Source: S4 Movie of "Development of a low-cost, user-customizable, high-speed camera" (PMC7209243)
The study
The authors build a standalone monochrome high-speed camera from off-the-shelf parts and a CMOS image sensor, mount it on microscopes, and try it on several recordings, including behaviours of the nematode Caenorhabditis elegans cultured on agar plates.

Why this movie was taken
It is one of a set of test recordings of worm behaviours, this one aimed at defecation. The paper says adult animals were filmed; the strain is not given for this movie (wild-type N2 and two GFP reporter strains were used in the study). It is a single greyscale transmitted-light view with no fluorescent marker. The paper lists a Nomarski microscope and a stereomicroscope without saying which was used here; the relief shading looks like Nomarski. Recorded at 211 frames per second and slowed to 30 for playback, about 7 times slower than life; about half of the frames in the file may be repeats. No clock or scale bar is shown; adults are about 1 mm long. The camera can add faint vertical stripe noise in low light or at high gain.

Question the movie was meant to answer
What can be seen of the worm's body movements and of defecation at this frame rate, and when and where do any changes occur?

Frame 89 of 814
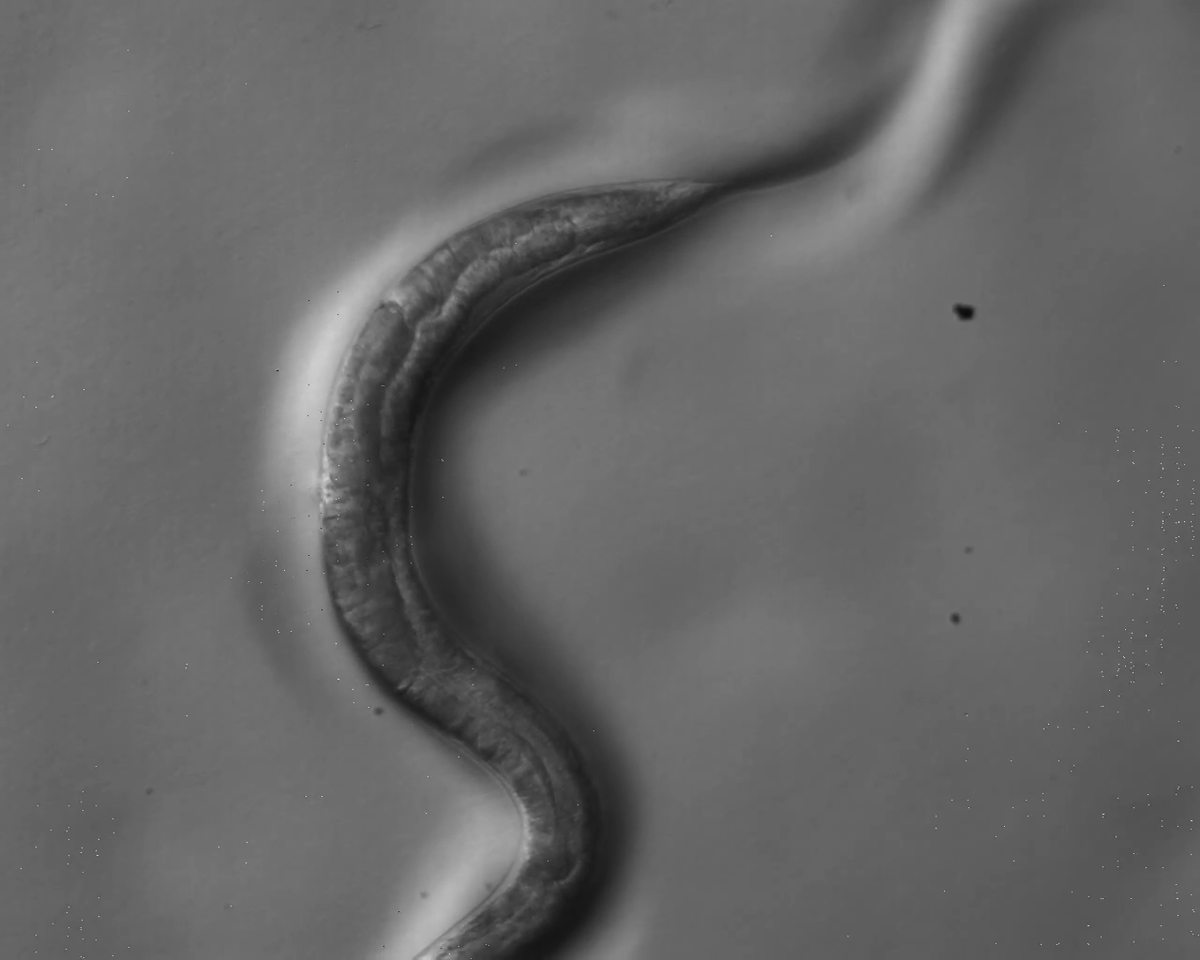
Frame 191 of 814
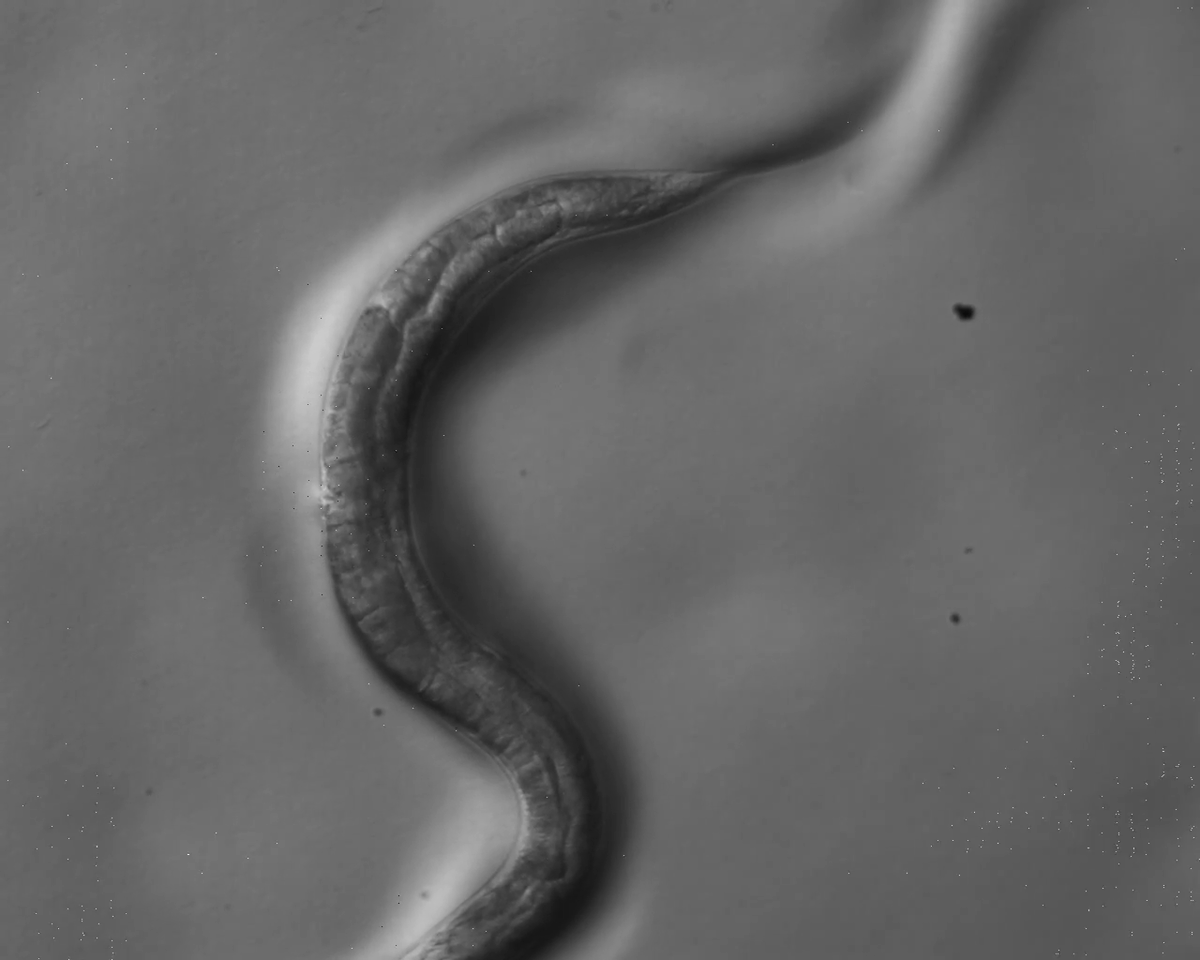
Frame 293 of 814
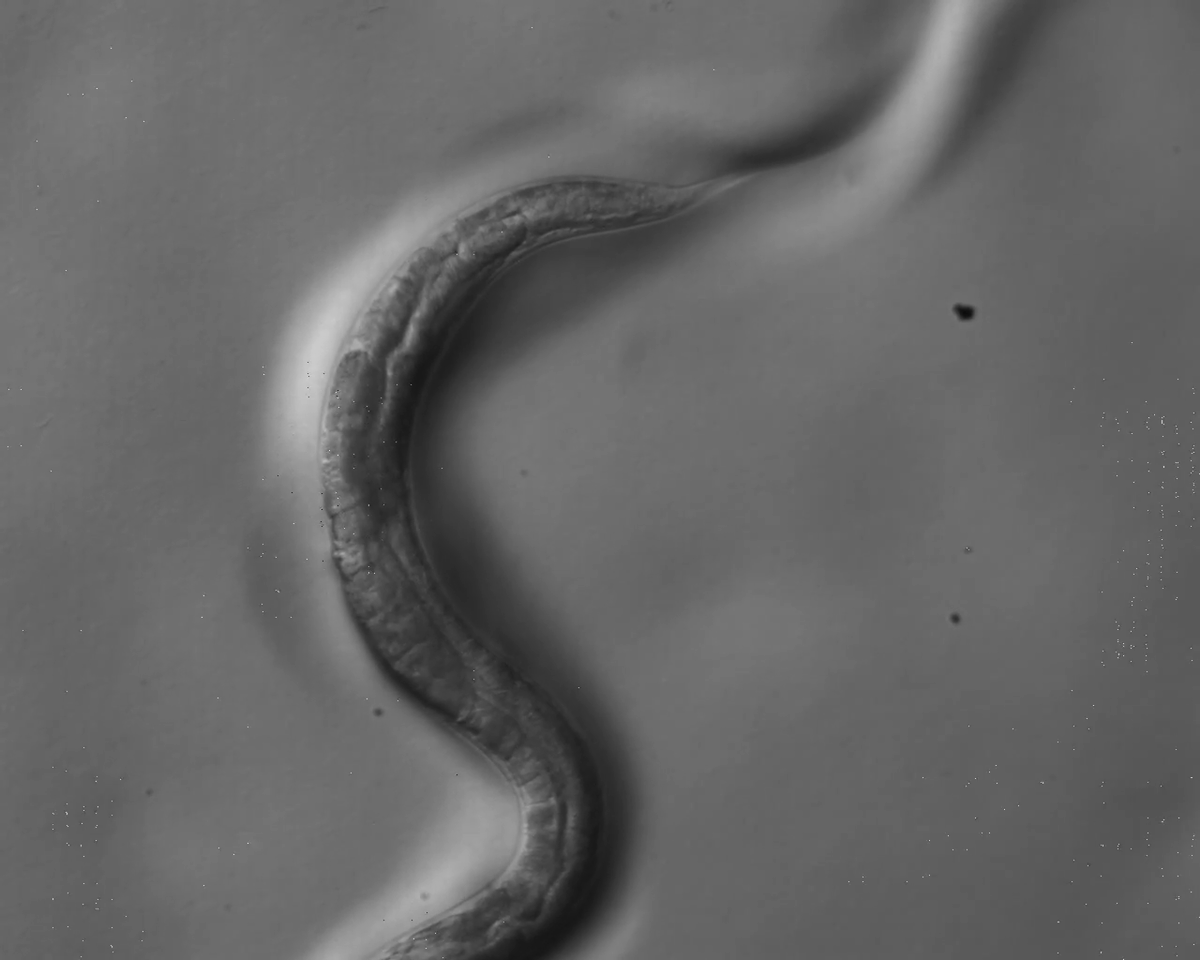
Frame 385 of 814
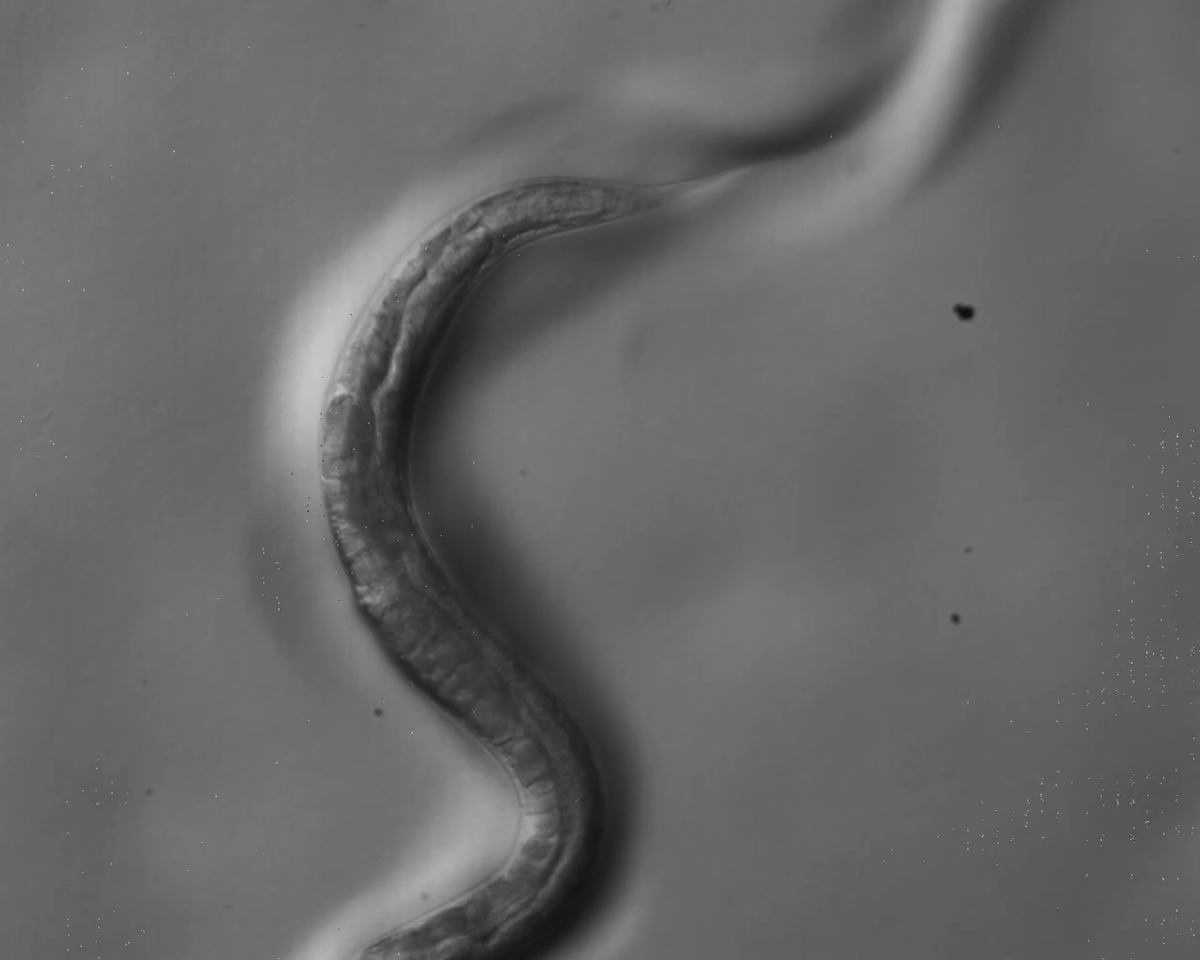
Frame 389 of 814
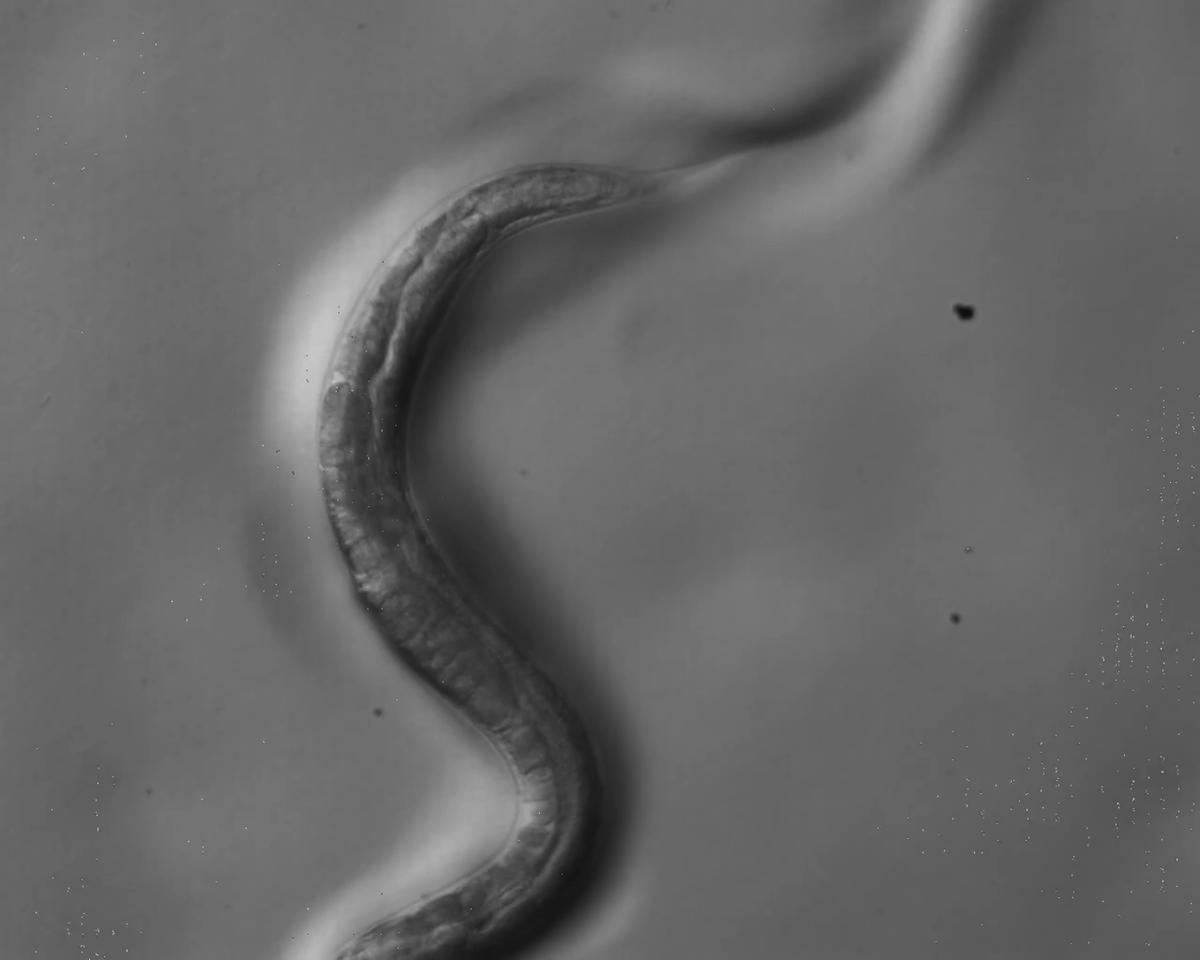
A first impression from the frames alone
The same stretch of body relaxes at two very different speeds: slowly after the first shortening, quickly after the expulsion squeeze. The posterior body lengthens by about 20% over roughly 1.7 s (to about frame 433). After the expulsion squeeze it regains nearly 10% in about a quarter of a second. That is roughly 11% versus 40% per second through the same cuticle and under similar internal pressure. If passive recoil set the pace, the rates should be closer. The slow phase may therefore be held back by body-wall muscle tension that decays gradually, whereas enteric muscle releases abruptly. Established work assigns the posterior contraction to body-wall muscle signalled by the intestine, and expulsion to enteric muscles driven by AVL and DVB. The difference in control is inference. The ratio does not depend on the absolute frame rate if repeated frames are spread evenly.

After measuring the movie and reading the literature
Worm's tail re-lengthens slowly, then quickly, during defecation
In the single defecation filmed, the rear of one worm took about a second to lengthen after its first squeeze but only about a sixth of a second to regain a smaller loss after the expulsion squeeze; why the speeds differ was not tested.

This rests on 1 of 1 defecation cycle, in one worm. The tests that would show a muscle cause (mutants lacking either contraction, muscle calcium, a worm that cannot crawl, repeated cycles) cannot be run on these files.

A worm's defecation has three known steps: the posterior body shortens (pBoc), the anterior body shortens (aBoc), and enteric muscles expel the gut contents (Exp). The first reader saw the posterior body re-lengthen slowly after the first and quickly after the last, and proposed that body-wall muscle lets go gradually and enteric muscle abruptly.

The clock is sound. Lamp flicker appears at the frequency expected for 211 file frames per second, with flat phase throughout, so there are no repeats or splices. Debris does not move.

I straightened the body and followed internal texture from the gonad-end notch to the tail base. After a flat stretch the posterior body lengthens by 11-18%, with a 10-90% time of about 1 s. It shortens by 2-5% around expulsion, then regains about 5% in 0.15-0.18 s. All three bands across the body agree on the order, and patch tracking supports it: 0.10 per s in the slow phase, 0.28 per s (whole stretch) or 0.39 per s (posterior half) in the fast phase. So the contrast is real here, but the regain is about 5-6%, not nearly 10%, and peak rates differ only about 1.3-1.5 fold.

Some measurements disagree. In short segments, two band measurements show no faster peak in the fast phase, and the control stretch beside the gonad shortens too. Whole-field flow gives smaller slow strain and misses the first part of the fast phase. I trust it less because it drifts, but it remains a disagreement.

The cause is untested. A small strain recovering faster than a large one argues against a single passive recoil. But the phases differ in other ways. In the middle of the fast phase the tail is almost still while the front moves forward, and forward movement after expulsion is known. Against crawling as the cause, patches were already lengthening before the notch moved forward, and the strain was highest near the tail. During the slow phase the anterior body is known to contract, so pressure need not be similar. DVB calcium is reported to fall over up to 2 s, so abrupt release is not established.

The source paper shows one still (Fig 7d) and no measurement. The nearest opened work tracked body length through these cycles with 2 s smoothing (PMC4657007). What is left as new is the pair of time courses from one cycle.

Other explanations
1. Reader's idea, gradual loss of body-wall muscle tension versus abrupt enteric release: about 30% as the main cause. For: one passive recoil should run slower for the smaller strain, and the opposite is seen; early slow lengthening (71-151) occurs with little net crawling; fast strain is greatest near the anus; body-wall muscle relaxes over about 5 s after optogenetic contraction (PMC4731793). Against: no muscle signal; DVB calcium returns to baseline only within 2 s (PMC3784516; immobilised worms, slow reporter); crawling and pressure differ between the phases.
2. Crawling past a stalled tail: about 50% as a contributor; evidence both ways above. Test needed: a worm that cannot crawl; not available.
3. Different pressure: the anterior body contracts during the slow phase, the gut has emptied by the fast phase. About 40% as a contributor. Pressure not measured.
4. Different stretches: fast strain is concentrated near the tail, slow strain is more spread out but patchy. Partly true.
5. Artefact: repeats, splices and stage drift rejected. Landmark error (about 3 px, roughly 1%) is too small for the whole-stretch contrast but large for short segments. Landmarks are mostly internal, so sliding against the cuticle is not excluded.

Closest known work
All read in passages only.
PMC4657007 (opened), nearest: automated body length over thousands of cycles at 10 fps with 2 s smoothing; pBoc relaxes asymmetrically; forward motion rises after expulsion. Same events; that smoothing cannot resolve a 0.16 s phase. 
PMC9120479 (opened): anterior and posterior half lengths with AVL, DVB and gut calcium, pBoc, aBoc and Exp separated. Same quantity; no comparison of relaxation speeds in the passages read.
PMC9492717 (opened): posterior muscles relax while anterior muscles contract; 60 fps gut flow, not body strain.
PMC4731793 (opened): body-wall muscle relaxation over about 5 s after optogenetic contraction; artificial, whole body.
PMC3784516 (opened): DVB calcium peaks immediately before Exp, back to baseline within 2 s; no body strain.
LEFT AS NEW: only the side-by-side time courses of the two re-lengthenings, in one cycle.

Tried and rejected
Repeated or clustered frames (rejected). Stage drift (rejected). Whole-field flow as the main strain measure: drifts and disagrees with kymograph and patches. Sub-segment kymograph strains: bands disagree, and two segment-band pairs run against the claim. My own earlier argument that the strain rate 'matches' the crawl speed: withdrawn as a tautology. A short tailward jerk near frame 385 was noticed, not pursued. S1 and S5 show no defecation.

